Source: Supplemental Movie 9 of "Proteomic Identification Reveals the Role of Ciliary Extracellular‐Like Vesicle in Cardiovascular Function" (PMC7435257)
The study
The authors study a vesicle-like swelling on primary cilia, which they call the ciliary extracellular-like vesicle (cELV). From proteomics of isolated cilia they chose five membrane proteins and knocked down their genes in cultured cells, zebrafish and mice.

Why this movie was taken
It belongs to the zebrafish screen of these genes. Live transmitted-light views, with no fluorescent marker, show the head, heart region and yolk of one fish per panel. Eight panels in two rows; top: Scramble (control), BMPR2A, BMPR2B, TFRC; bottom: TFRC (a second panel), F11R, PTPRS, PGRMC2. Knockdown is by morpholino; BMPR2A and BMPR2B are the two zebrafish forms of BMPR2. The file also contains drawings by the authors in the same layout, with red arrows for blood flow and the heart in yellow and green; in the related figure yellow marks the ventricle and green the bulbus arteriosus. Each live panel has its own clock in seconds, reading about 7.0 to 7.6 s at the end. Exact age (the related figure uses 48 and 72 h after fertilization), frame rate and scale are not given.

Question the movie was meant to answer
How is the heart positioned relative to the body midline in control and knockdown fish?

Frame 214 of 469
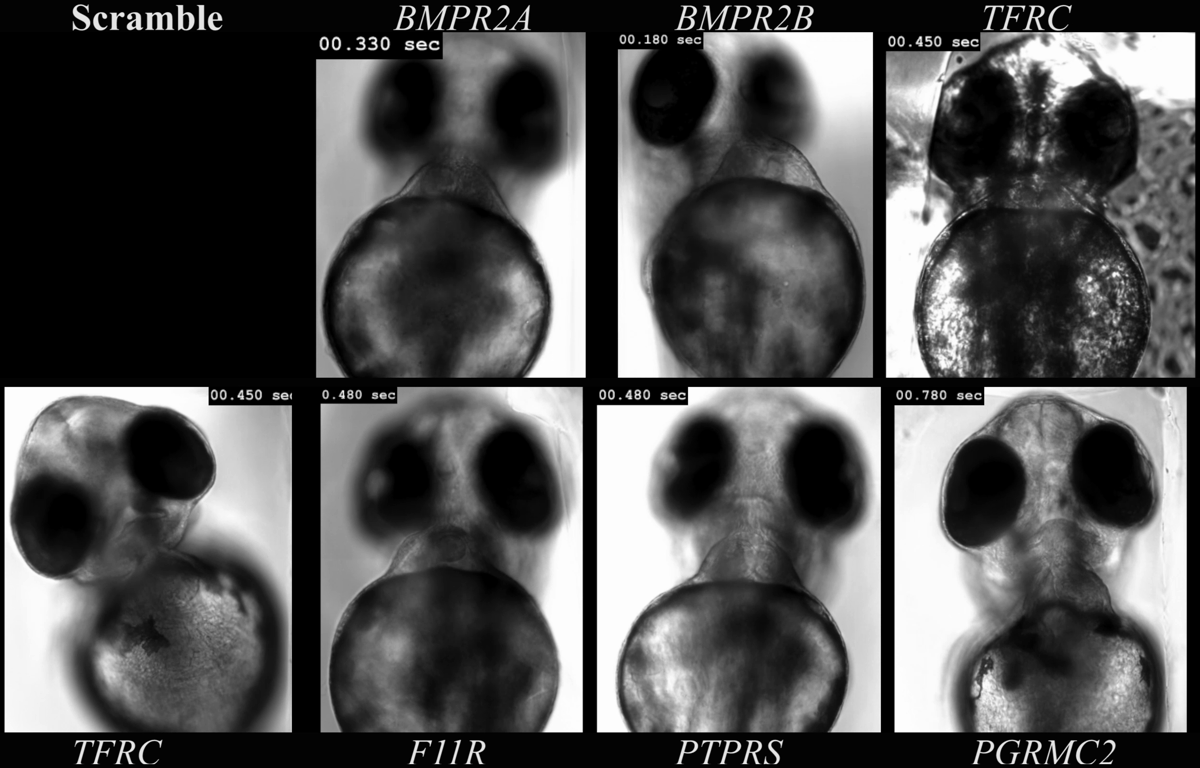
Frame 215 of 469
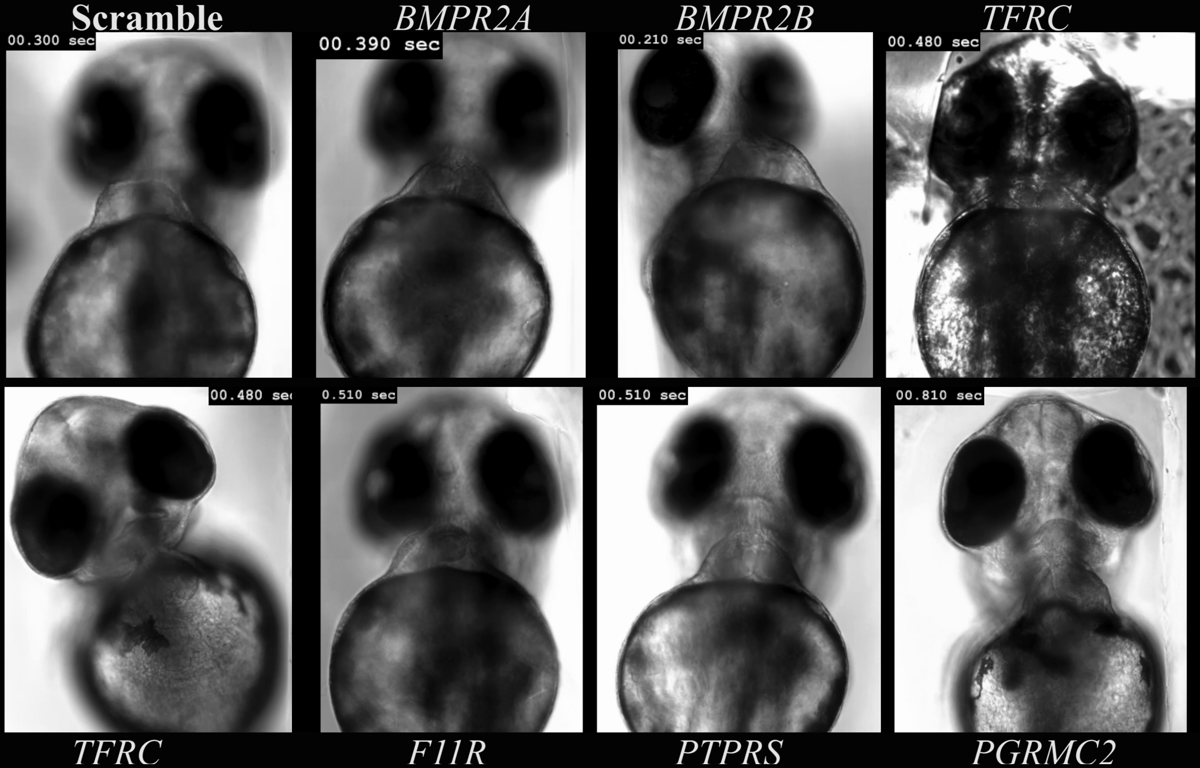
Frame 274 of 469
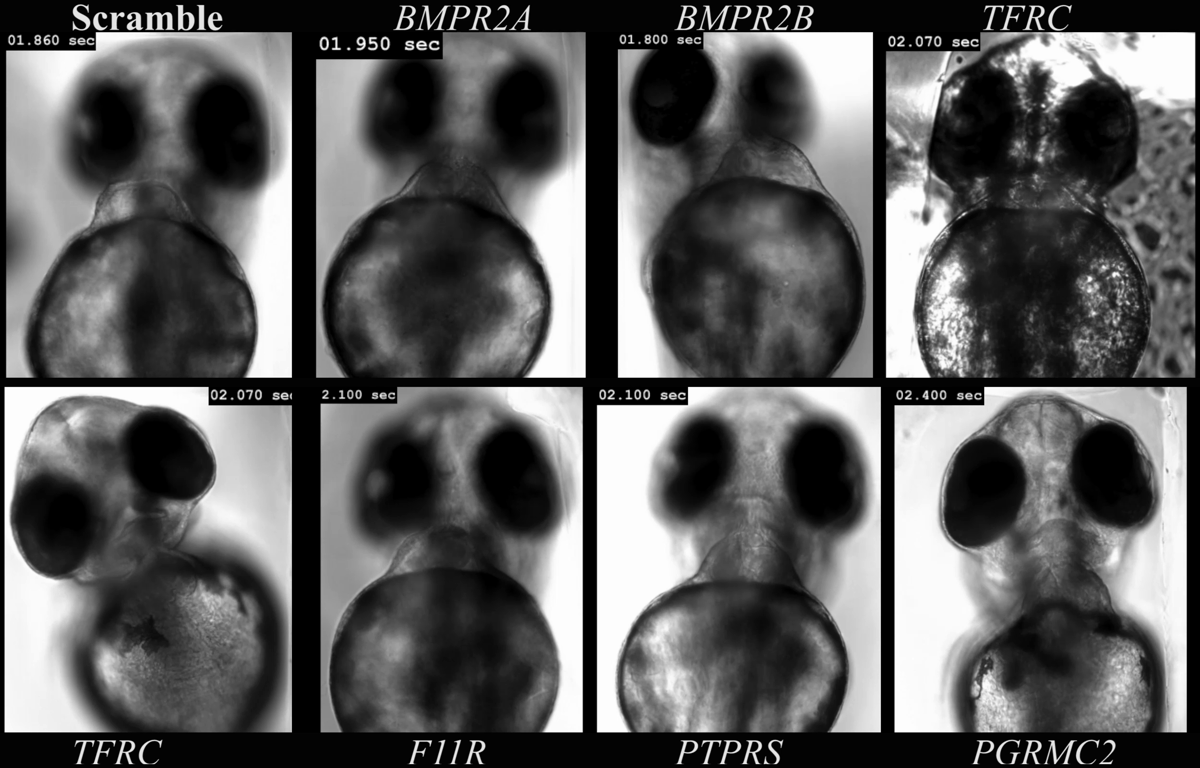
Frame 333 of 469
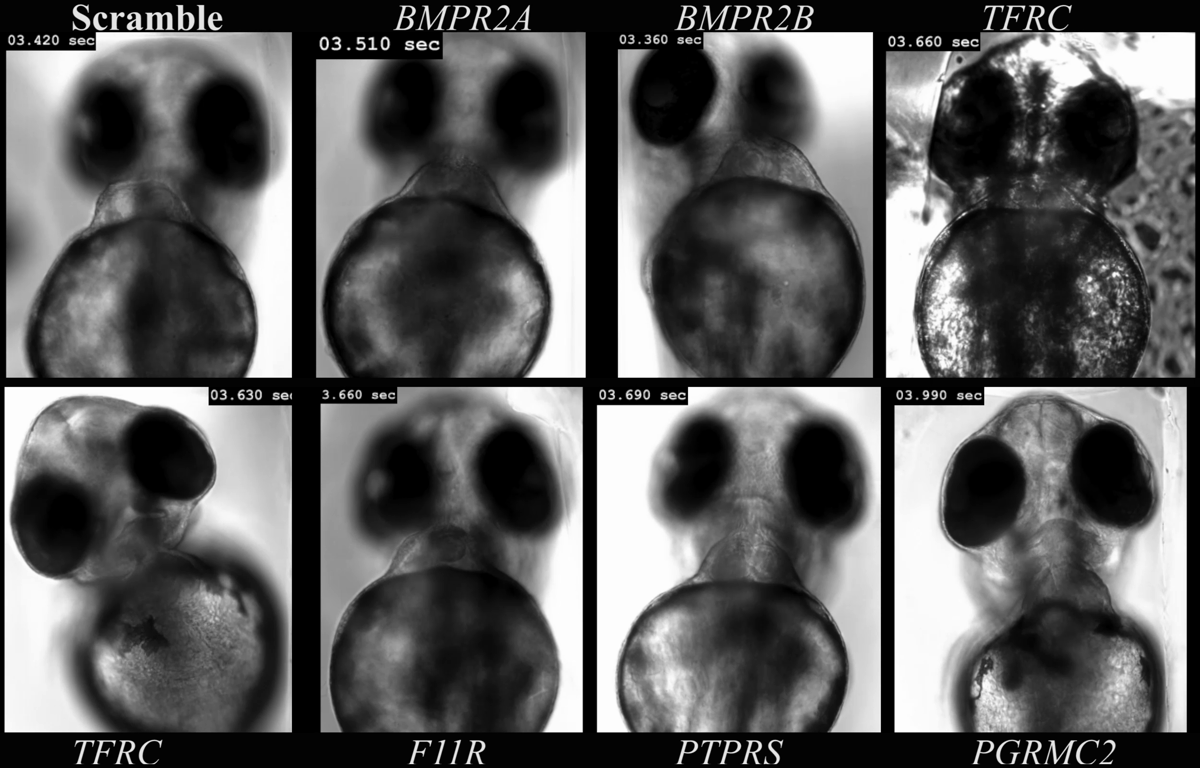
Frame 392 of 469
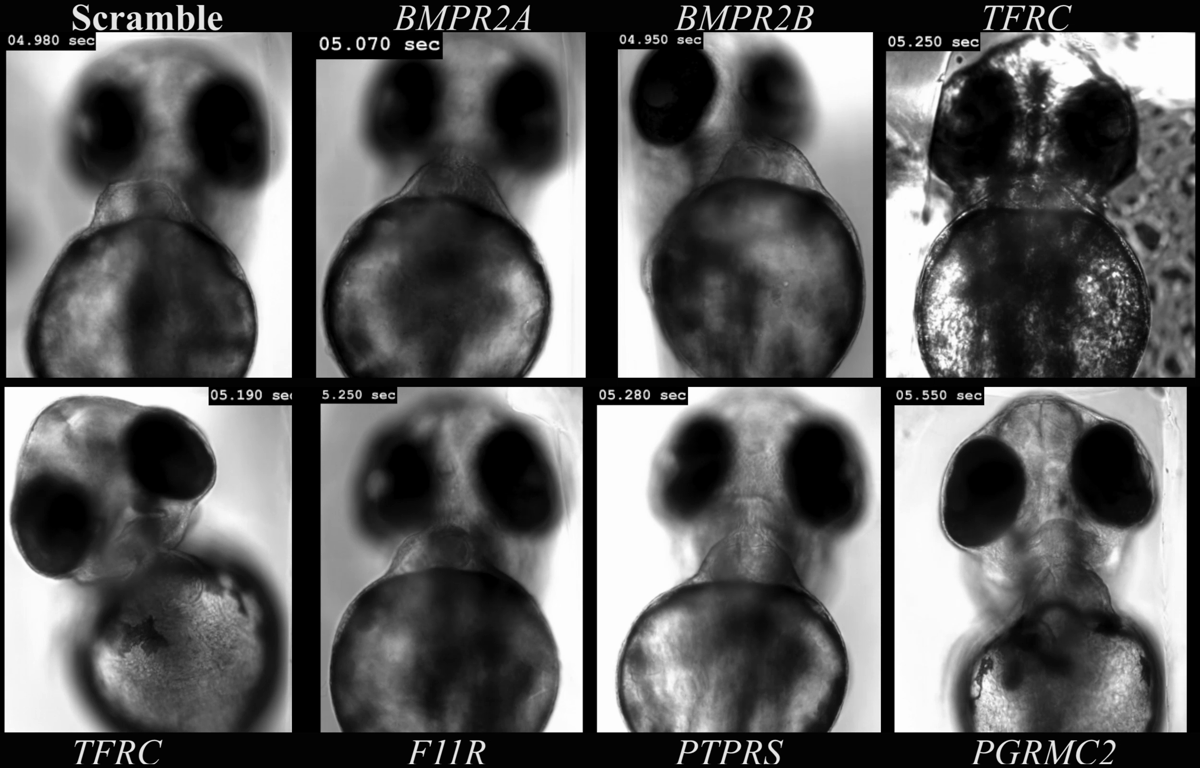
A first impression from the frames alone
The two BMPR2 hearts share a mirrored chamber order, but only one is displaced from the midline. The earlier notes record that the chamber with the fast jump or emptying, probably the atrium, lies toward the viewer's right in both BMPR2 fish. In control and F11R it lies toward the left. BMPR2B's beating tissue is far to the right of the line between the eyes, whereas BMPR2A's is close to that line in a nearly level fish. Zebrafish jogging and looping are known to be separable steps, so BMPR2A may have reversed looping with little or no reversed jogging. A single 'right' label would hide that. Chamber names are inferred from timing, BMPR2B is rolled, and there is one fish per gene.

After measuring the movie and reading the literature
Mirrored BMPR2A heart reappears under another label
In both "BMPR2" fish (2 of 2, one per gene) the heart chambers appear in the mirror image of the control's order, but the BMPR2A panel shows the same animal that another movie labels "F11R mRNA; normal, left" and the other fish looks rolled, so a gene-specific split between looping and sideways shift cannot be claimed.

In a zebrafish the heart tube first shifts sideways (jogging, about a day after fertilization), then bends (looping). The first reader proposed that both BMPR2 fish have a reversed bend, but only BMPR2B a reversed shift. The tests this needs, an early image, a chamber marker, a roll angle, control of image handedness and more than one fish per gene, cannot be run on these files.

The reversed order is seen. Averaged over 14-15 beats, one chamber empties abruptly and refills slowly while its neighbour fills, as an atrium feeding a ventricle should; its identity is inferred. It lies on the viewer's right in 2 of 2 BMPR2 panels and on the left in 3 of 3 measured panels labelled normal. BMPR2B gives the weakest signal.

The position difference is also measurable: 0.14 interocular distances left of the eye midpoint in BMPR2A, 0.72 right in BMPR2B. BMPR2B looks rolled, with one large sharp eye and one blurred, and its yolk lies 0.47 right of the eyes. From the yolk centre the hearts lie 0.12 and 0.24 to the right. Two measurements speak against roll as the whole answer: an axis drawn from eyes to yolk leaves BMPR2B at +0.55, and eye sharpness differs as much in control and F11R. I rate roll as the main cause at about 60%; a real BMPR2B displacement stays open.

The decisive problem is identity. The BMPR2A panel and Movie S10's "F11R mRNA; normal, left" show the same animal: correlation 0.997, fine detail 0.954 against 0.087 mirrored. Of 42 panel pairs, only this and the expected shared control exceed 0.92; a yolk mark and a speck outside the fish coincide. The chamber order is the same in both, yet one is called reversed and the other normal; Fig. S12c prints both. A mix-up during assembly would suffice; the files cannot say. The order alone does not follow the labels in S10 either: 3 of 6 "normal; left" panels, this animal included, are mirrored, 1 has the control order, 2 are unread or unclear.

The paper already calls both hearts "abnormal; right" and counts 47/50 and 41/50. The nearest paper opened, PMC13050836, reports looping defects in bmpr2a and bmpr2b mutants and cites 2008 knockdown work; jogging and looping are known to be separable.

Conclusion: mirrored order in the displayed images is shown for these two panels only. A BMPR2A-specific split of looping from jogging is not supported. Next: raw files for the shared animal, recorded image orientation, and marker-based scoring of both steps in mutants.

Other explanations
These are not mutually exclusive.
(a) True reversed looping with unreversed jogging in BMPR2A: about 4%. Separable in principle (PMC8230053), but jogging cannot be read from a looped heart, and the animal's label is contradicted.
(b) Both hearts are simply mirrored loops, as the paper's "abnormal; right" says and the literature predicts: about 45% for BMPR2B, less for BMPR2A because of the label conflict.
(c) Some recordings are displayed mirrored or seen from the opposite face: about 35%, untested; 3 of 6 S10 "normal; left" panels have the mirrored order.
(d) Chamber timing misread: about 10%; the filling sequence is visible in BMPR2B, but BMPR2A's edges are less clear and two partner chambers are nearly symmetric in time.
(e) A real rightward displacement of the BMPR2B heart: about 35%; supported by the +0.55 axis value, opposed by the yolk shift.
(f) Two similar fish rather than one reused recording of an animal: rejected by fine texture and by a speck outside the fish.

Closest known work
Nearest paper opened: PMC13050836: bmpr2a and bmpr2b mutants show looping abnormality at comparable frequency, and it cites Monteiro et al. 2008 (not found in PMC, not opened) for left-right heart defects after single bmpr2a or bmpr2b knockdown. Same genes and organ; no per-fish jog/loop split in the passages read. PMC8230053 (opened): looping can be uncoupled from jogging on spaw loss; same principle, other gene. PMC3554567 (opened): Nodal and Bmp4 set jogging; Bmp4 loss alone leaves it normal. PMC3183088 (opened): bmpr1aa mutants lose leftward jog and rightward loop together; a type I receptor, opposite to the uncoupling proposed. Left as new in biology: nothing established here.

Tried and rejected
Automatic yolk-edge axis for control, F11R and PTPRS (landed on interior shadow; discarded). Eye sharpness as a roll measure (1.4-fold in BMPR2B, 1.6 and 1.8 in control and F11R, so it does not support roll). Frame-by-frame alignment of S9 BMPR2A with S10 F11R mRNA (mean match at most 0.33; only rates 0.9-1.3 were tried, and playback rates and duplicated frames differ), so the same animal is established but not the same beats. S10 scramble boxes missed the heart. S10 PGRMC2 MO and F11R MO too close to call (-8 and -7 px).

